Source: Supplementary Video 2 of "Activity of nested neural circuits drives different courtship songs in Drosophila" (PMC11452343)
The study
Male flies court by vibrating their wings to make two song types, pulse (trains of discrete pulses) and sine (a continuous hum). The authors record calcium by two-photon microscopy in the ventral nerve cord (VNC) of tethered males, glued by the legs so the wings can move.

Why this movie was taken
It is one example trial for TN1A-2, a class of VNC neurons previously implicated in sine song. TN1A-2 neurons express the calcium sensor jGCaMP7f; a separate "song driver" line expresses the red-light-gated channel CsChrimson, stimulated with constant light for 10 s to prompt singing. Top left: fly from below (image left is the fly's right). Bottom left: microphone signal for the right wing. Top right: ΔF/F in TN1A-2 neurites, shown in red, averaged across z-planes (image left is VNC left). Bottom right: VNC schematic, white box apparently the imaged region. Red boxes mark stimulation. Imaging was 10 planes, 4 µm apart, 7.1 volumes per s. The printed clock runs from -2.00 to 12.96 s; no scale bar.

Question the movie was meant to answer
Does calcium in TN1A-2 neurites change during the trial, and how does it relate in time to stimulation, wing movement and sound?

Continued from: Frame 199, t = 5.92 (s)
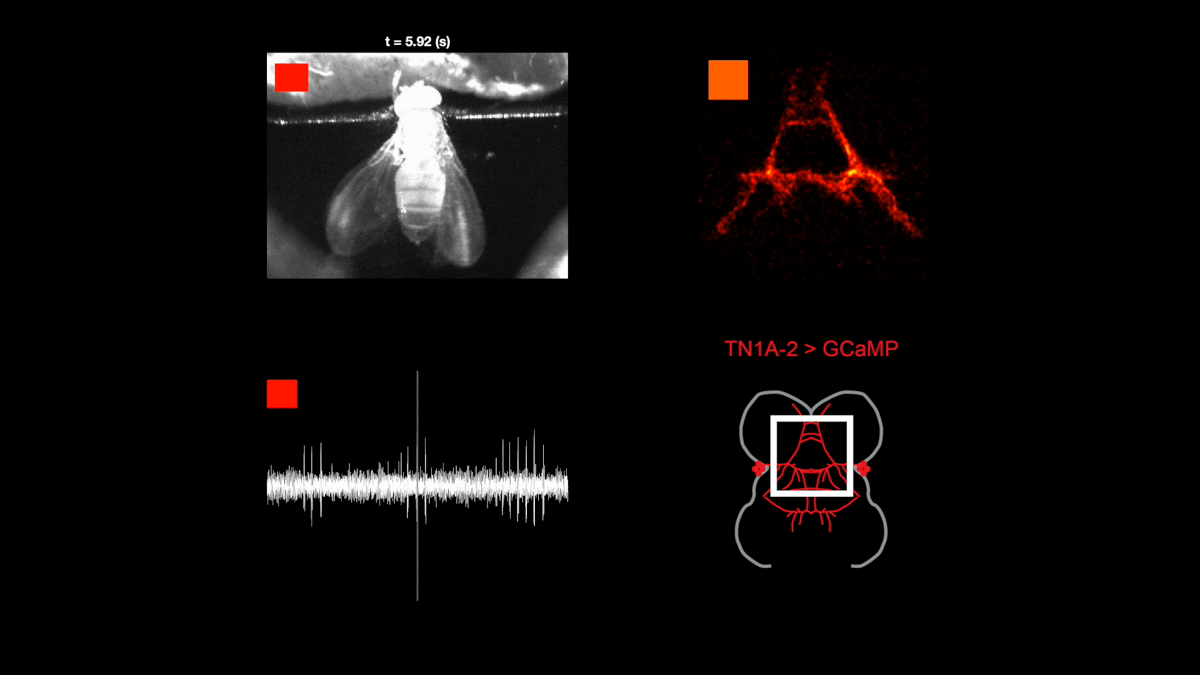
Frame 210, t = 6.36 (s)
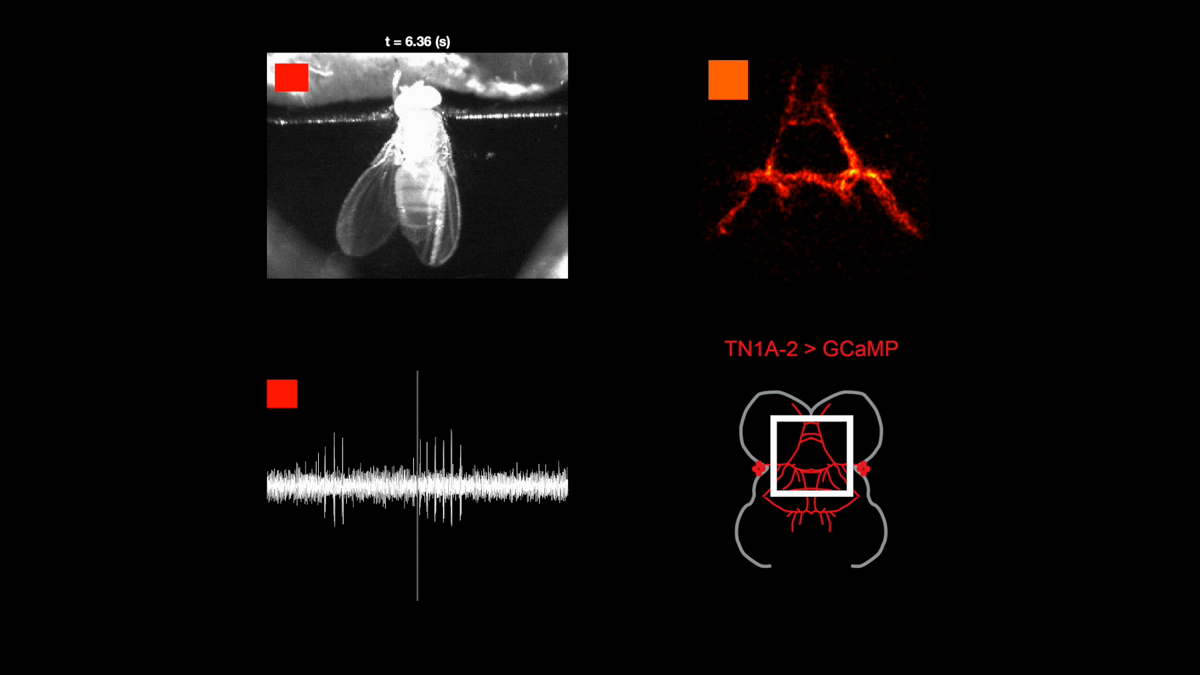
The male alternates again between pulses and probable sine, and TN1A-2 activity follows in small steps. The four-pulse group ends near 5.97 s, and TN1A-2 calcium dips by about 7% in the volume that covers its end. Low-amplitude sound follows for almost 0.4 s, clearly thicker than noise, with both wings held steadily apart and the left wing's veins doubled, consistent with small, continuous vibration. Over this hum TN1A-2 calcium climbs by about a fifth, to one of its highest levels so far by 6.24 s. No single small dip would stand out from flicker, but most pulse groups have now been met by one and the hum between them by a rise.

By 6.36 s the left wing has swung in over the abdomen and both outlines are sharp, just after the first weak pulse of a new train. Repositioning therefore comes before the louder pulses. The left wing also sat inward between pulses at 2.76 and 4.04 s, and its outward blur at 5.92 s coincided with a pulse, so the wing is probably thrown outward on each stroke from an inward resting position.

The train now starting, about six or seven pulses until 6.6 s, gives a longer test of whether pulse song lowers TN1A-2 activity.

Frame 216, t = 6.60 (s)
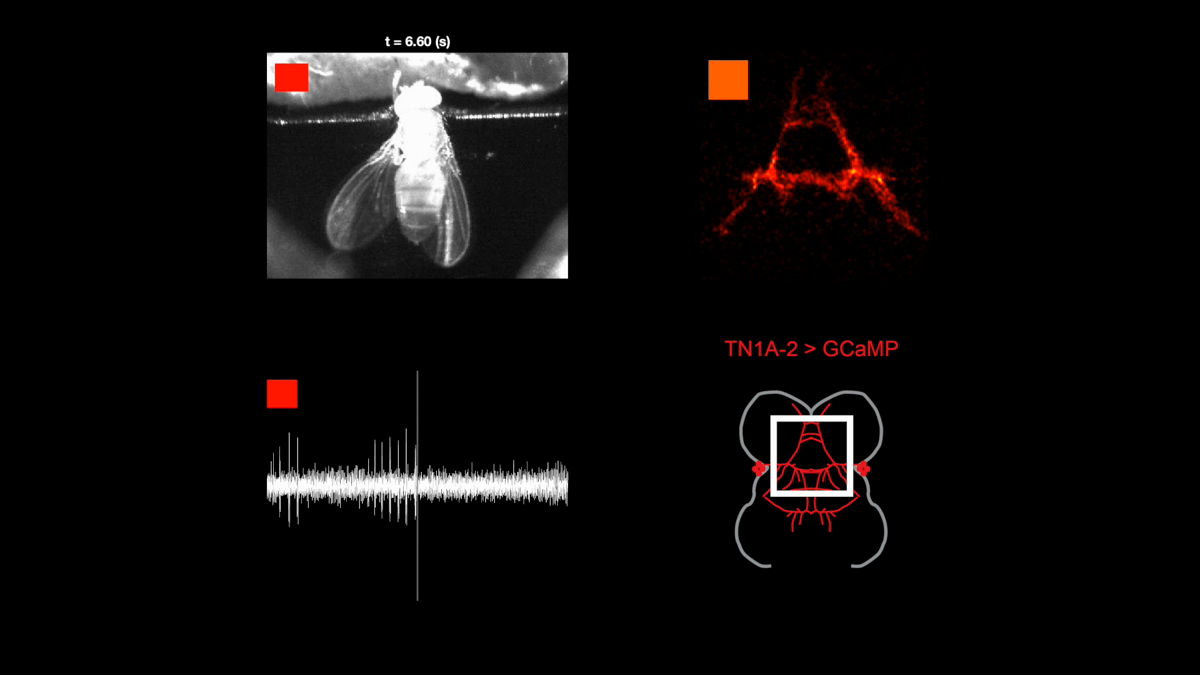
TN1A-2 activity drops by about a fifth as the male completes a longer pulse train under unchanged driver light. After the weak first pulse, six stronger pulses pass between roughly 6.37 and 6.59 s, about 40-50 ms apart. TN1A-2 calcium steps down at 6.40 s and again at 6.52 s, then stays low through 6.60 s. The loss is largest in the VNC-right arbors, the crossing band and the anterior neurites, and smaller on the VNC left. A fall that starts with the train and deepens within about 0.2 s fits reduced firing smoothed by calcium and sensor decay. It matches the dip near 2.8 s in size, after a train of similar length, and supports lower activity during pulse song, although each step is a single imaging volume.

The right wing swings out at 6.44 s, returns, and is out again by 6.56-6.60 s, consistent with intermittent strokes. The left wing drifts off the abdomen by 6.60 s, perhaps resuming the sine posture. The next 0.8 s of sound contains no strong pulses, so recovery of TN1A-2 calcium there would strengthen the sine link.

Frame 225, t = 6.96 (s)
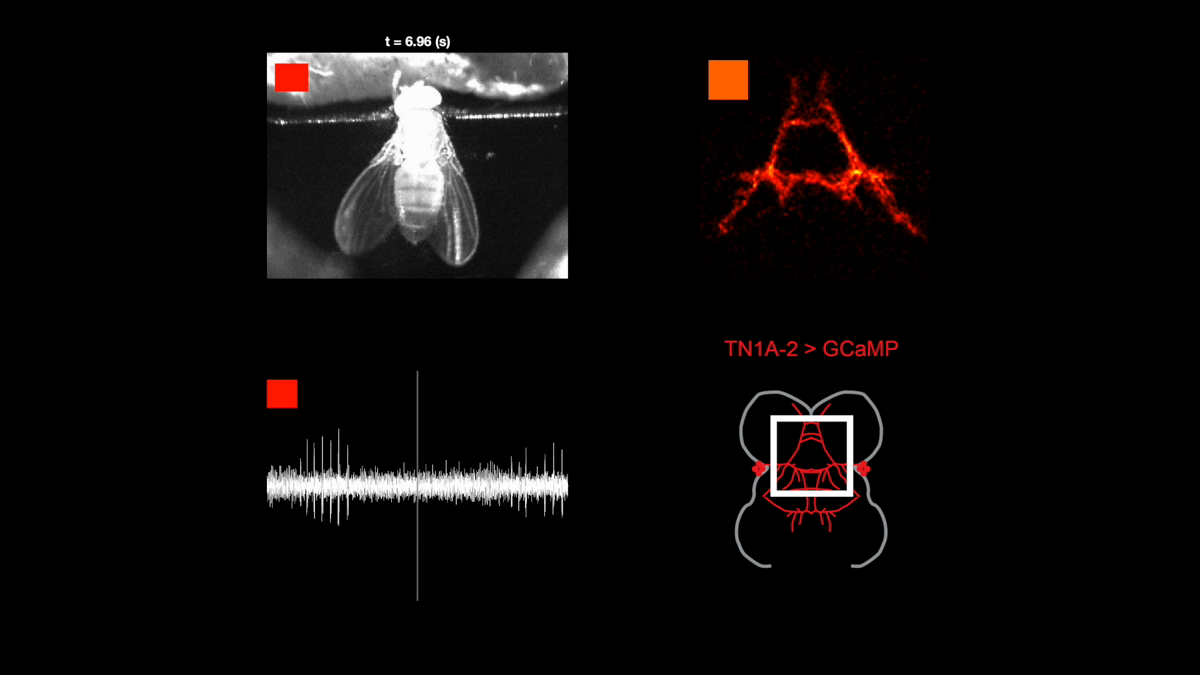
TN1A-2 activity rebounds as the male ends the pulse train and resets his wings, while the driver light stays on. The last pulse passes at about 6.59 s. TN1A-2 calcium remains low at 6.64 s, begins to recover around 6.68-6.80 s, and by 6.96 s is back near its level before the train, with brighter lateral arbors on both sides, crossing band, and anterior neurites with their crossing fibres. This second dip and recovery around a longer pulse train strengthens the link between TN1A-2 activity and the non-pulse phase, and makes noise or steady adaptation less likely.

The wings change early: by 6.72 s the right has drawn inward and the left outward, restoring the more even spread seen at 3.12 s.

The sound is faint but not silent: from about 6.65 s its band is roughly a tenth thicker than the pre-stimulus noise, so a soft hum probably starts within about 0.1 s of the last pulse. TN1A-2 recovery therefore accompanies soft sine rather than clearly preceding it. Feedback from the repositioned wings could also contribute.

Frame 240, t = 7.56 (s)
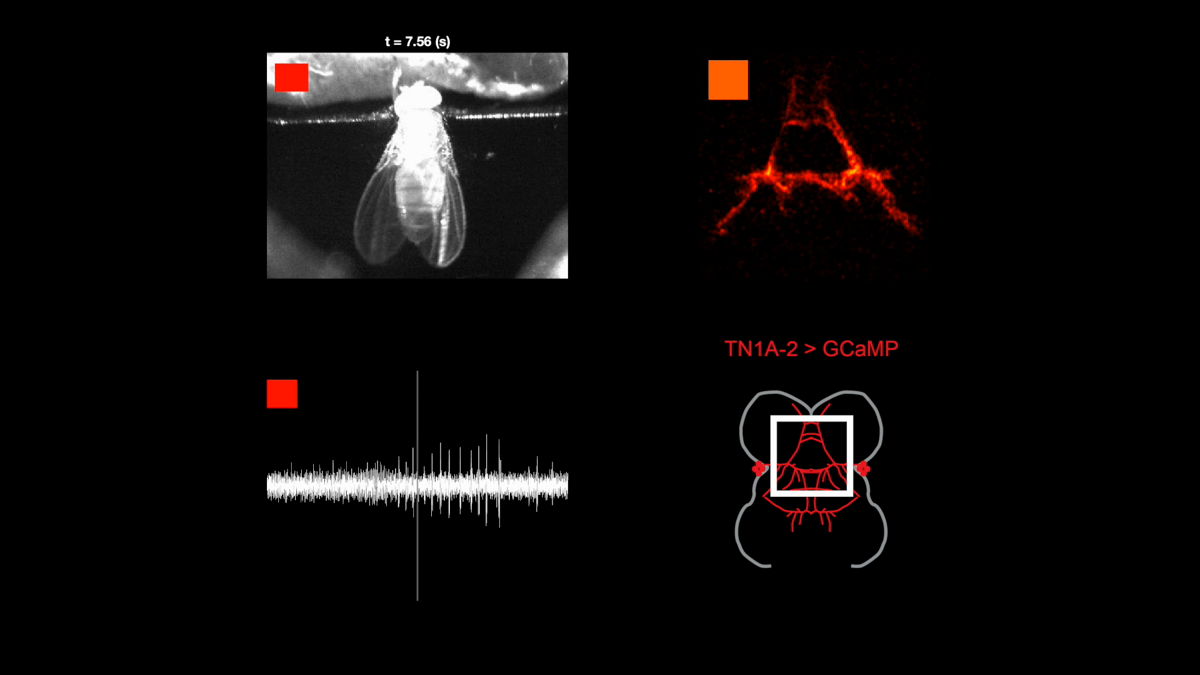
The male holds another 0.8 s of probable sine, then turns back to pulse song under unchanged driver light. TN1A-2 activity reaches its highest level of the trial so far: calcium rises by a further tenth or so and peaks at about 7.24-7.36 s in the lateral arbors, crossing band and anterior neurites, as the sound thickens to its fullest near 7.3-7.4 s. The calcium rise is much smaller than the change in sound, so hum loudness alone does not set TN1A-2 activity.

Weak pulses open the train between 7.46 and 7.54 s. The wings keep their even sine spread until at least 7.44 s, but by 7.56 s, between pulses, both are drawn inward, the left over the abdomen. The right wing, which stayed extended in earlier trains, now moves with the left.

TN1A-2 calcium is already dimmer by 7.56 s, about 15% below its peak, on both sides. The fall begins as the hum ends and the first pulses arrive, but rests on one or two imaging volumes. About eight louder pulses follow until 8.0 s, giving a longer test for a third dip.

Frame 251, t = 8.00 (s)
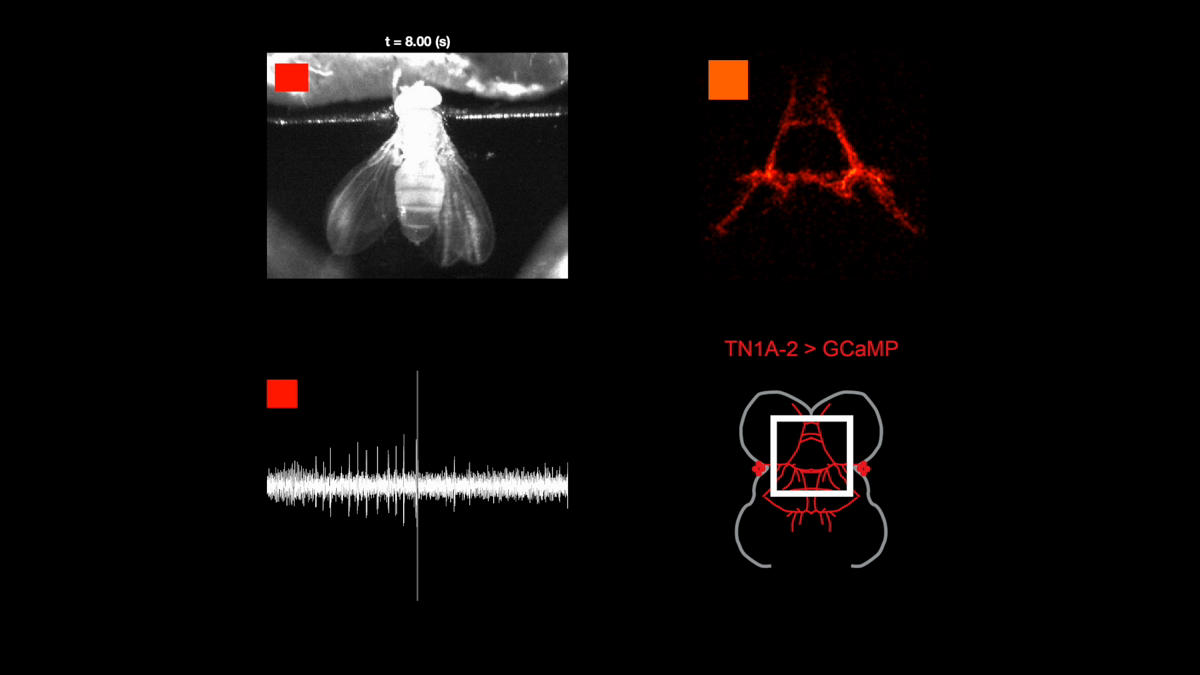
TN1A-2 activity falls throughout the longest pulse train since the first second of song, giving the deepest dip so far. After the weak opening pulses, the male sings eight louder ones between about 7.64 and 8.00 s, mostly 35-65 ms apart. TN1A-2 calcium steps down volume by volume and by 8.00 s is about 30% below its peak near 7.3 s, on both sides and in every branch, most in the crossing band. The trains near 2.8 and 6.5 s were shorter and cost about a fifth, so the loss grows with train length. That fits reduced firing during pulse song, integrated by slow calcium and sensor decay. The fall is partial, so TN1A-2 neurons may keep firing at a lower rate rather than stop.

In other work, pulse-driving and sine-driving VNC neurons inhibit each other (PMC10600009), which would explain a fall under constant driver light. A slow run-down of the response could add to it, and the next half-second should show whether calcium rebounds.

The wings use a different posture in this train: in the sharp frames at 7.76 and 7.84 s both are held apart, and the left is not drawn over the abdomen. At 8.00 s, on the last loud pulse, both wings sweep broadly outward, consistent with a strong bilateral stroke.

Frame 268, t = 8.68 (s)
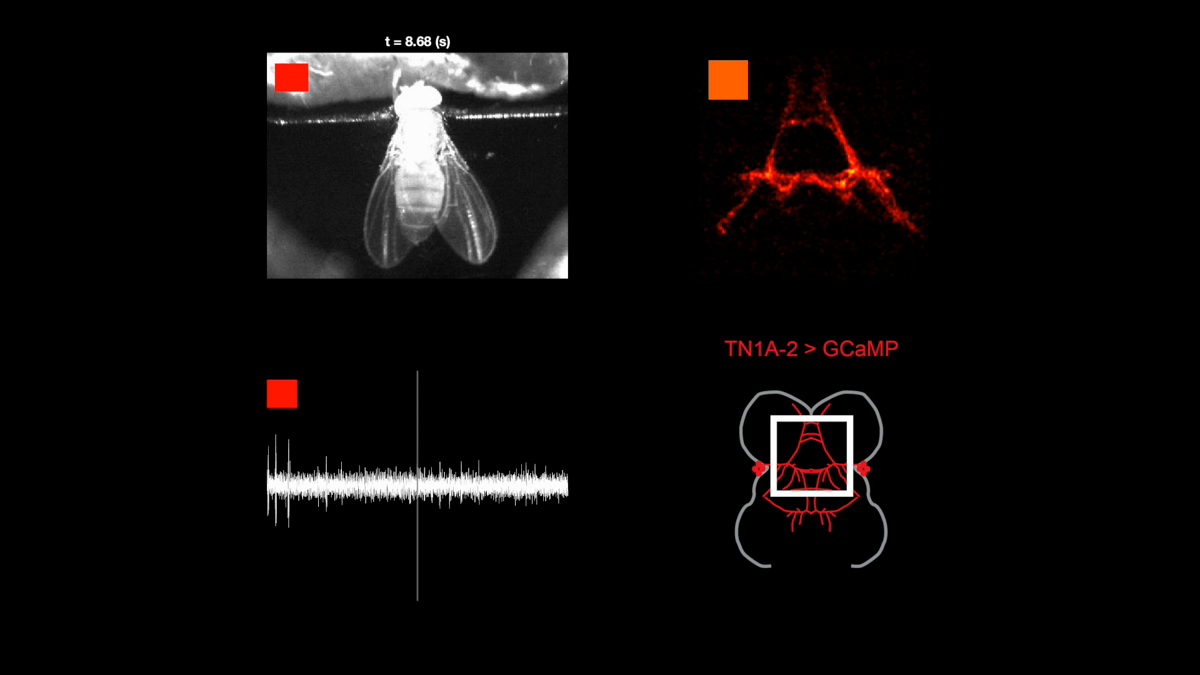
The male leaves pulse song and TN1A-2 activity partly rebounds, completing a third fall and recovery under constant driver light. After the last loud pulse at 8.00 s, TN1A-2 calcium is about 15% brighter by 8.12 s, and by 8.52-8.68 s it has regained about half of what it lost, strongest along the crossing band and at the VNC-right branch point. It stays below the peak near 7.3 s, so the response may be starting to run down.

One weak pulse near 8.20 s interrupts the quieter phase. By 8.24 s the left wing has swung toward the abdomen, then it returns outward by 8.44 s, so the circuit briefly re-entered the pulse posture without a clear calcium dip. From about 8.35 to 8.7 s the sound is slightly thicker than noise, much weaker than the earlier hum, so soft sine is likely while calcium recovers.

By 8.68 s wing use has reversed: the right wing is drawn in and the left reaches further out, perhaps a switch of the leading wing. VNC-right calcium is still at least as bright as the left, so its lead probably reflects expression or sampling rather than which wing is extended. The microphone, on the right wing, could also miss song from the left.

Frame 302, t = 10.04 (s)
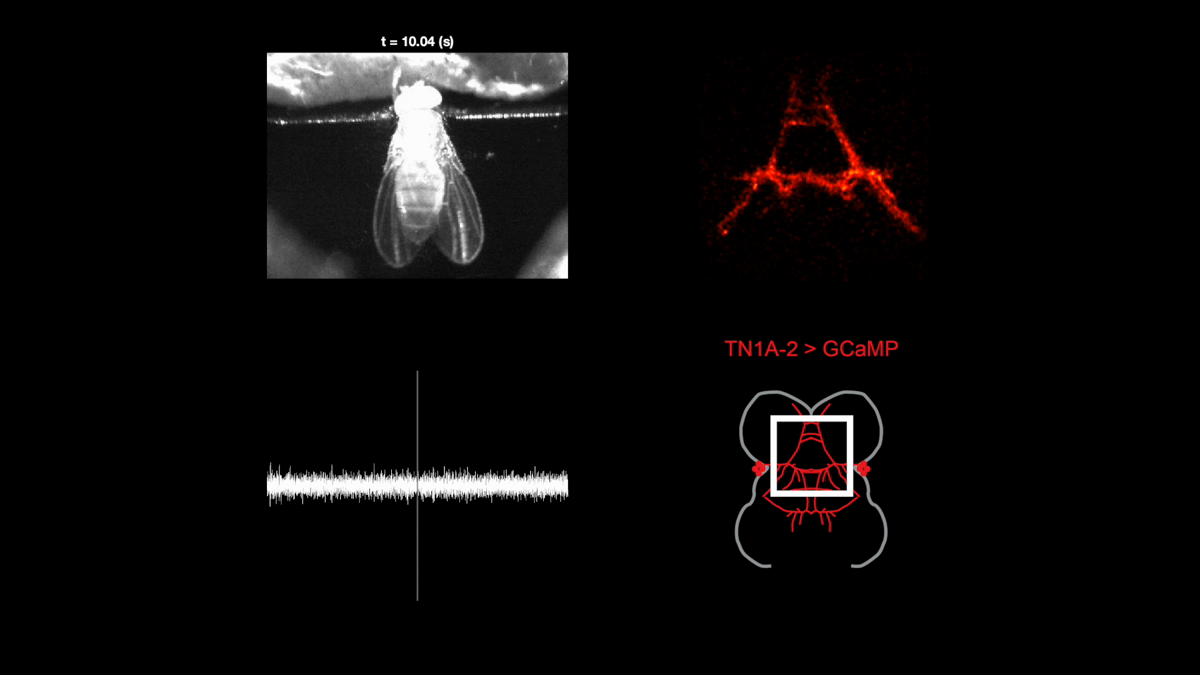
The driver light has just gone off: the stimulation markers are gone at 10.04 s, and TN1A-2 neurons enter this offset with calcium still high, about 80% of its peak near 7.3 s. About 0.04 s is too short for calcium and sensor decay to show whether firing has stopped.

In the last 1.4 s the male produced no clear pulses, yet TN1A-2 calcium did not simply hold. It fell by about a sixth by 8.92 s as the faint hum waned, rose again at 9.20-9.32 s, when the sound thickened slightly and briefly, and dropped back by 9.48 s. These swings are as large as the pulse-related dips, so TN1A-2 activity can fall without pulses, perhaps whenever sine drive weakens. From about 9.4 s the sound stays at noise while calcium remains near three quarters of its peak, so high calcium does not require audible song, though inaudible sine remains possible. Song output may be tiring downstream of TN1A-2.

Both wings blurred widely at 8.92 and 9.36 s without a matching loud sound, so quiet vibration or repositioning is possible. By 9.80 s they are sharp and drawn inward, and after a brief outward flick at 10.00 s they are only slightly wider. The coming seconds will test whether this activity needs continued driver input.

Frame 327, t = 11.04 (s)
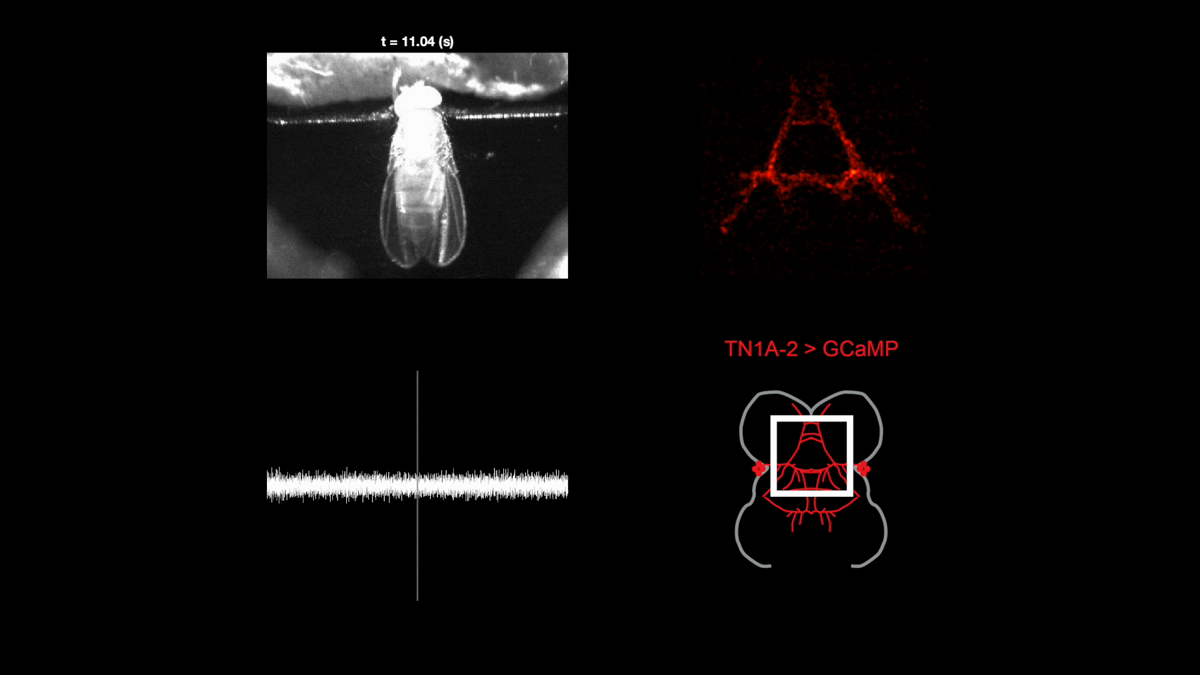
TN1A-2 activity winds down slowly after the driver light goes off, rather than switching off with it. Calcium starts falling within about 0.2 s, is down by a quarter at 10.6 s and by almost half at 11.04 s, on both sides and a little faster on the VNC right. A full second after offset it still traces most of the arbor, including the anterior neurites.

In fly visual neurons jGCaMP7f signal falls by half in about 0.28 s (PMC10060165), whereas here that takes about 1.1 s. The slow fall therefore suggests tapering firing that outlasts the stimulus, perhaps through recurrent circuit activity. Slow clearance of calcium accumulated over 10 s, or lingering driver depolarization, could also explain it.

The male draws his wings inward between about 10.2 and 10.45 s, then holds them folded almost exactly as at rest. Sound remains noise throughout. Residual TN1A-2 calcium therefore persists with still wings and no audible song, making ongoing vibration feedback a poor explanation for it and showing that elevated calcium alone does not ensure song.

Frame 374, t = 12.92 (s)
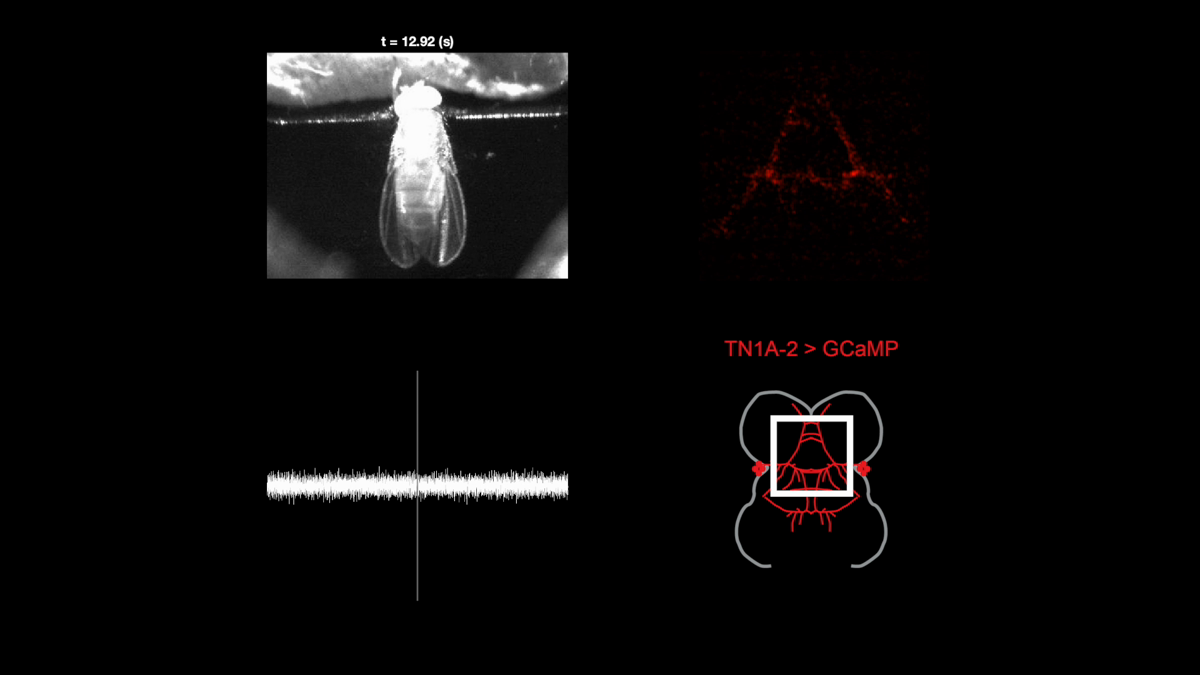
TN1A-2 activity keeps winding down toward rest but hasn't fully returned to baseline almost 3 s after the driver light went off. Calcium falls smoothly across the whole arbor, with no rebound beyond flicker, to about a fifth of its level at light-off. By 12.92 s the crossing band is patchy and the anterior crossing fibres are nearly lost, while the branch points and VNC-right anterior neurite remain clearest. These were bright sites earlier, so they probably just stay above noise longest.

The wings stay still, folded over the abdomen, and sound remains noise, so the residual signal needs no ongoing song. The smooth decline fits tapering firing or slow calcium clearance after 10 s of drive; this trial can't separate them.

Overall, TN1A-2 neurons were recruited after pulse song had begun, rose during probable sine and fell by a fifth to a third in longer pulse trains. That supports a sine-related role, but high calcium without audible song shows that their activity alone doesn't guarantee song, and one trial can't establish causation.

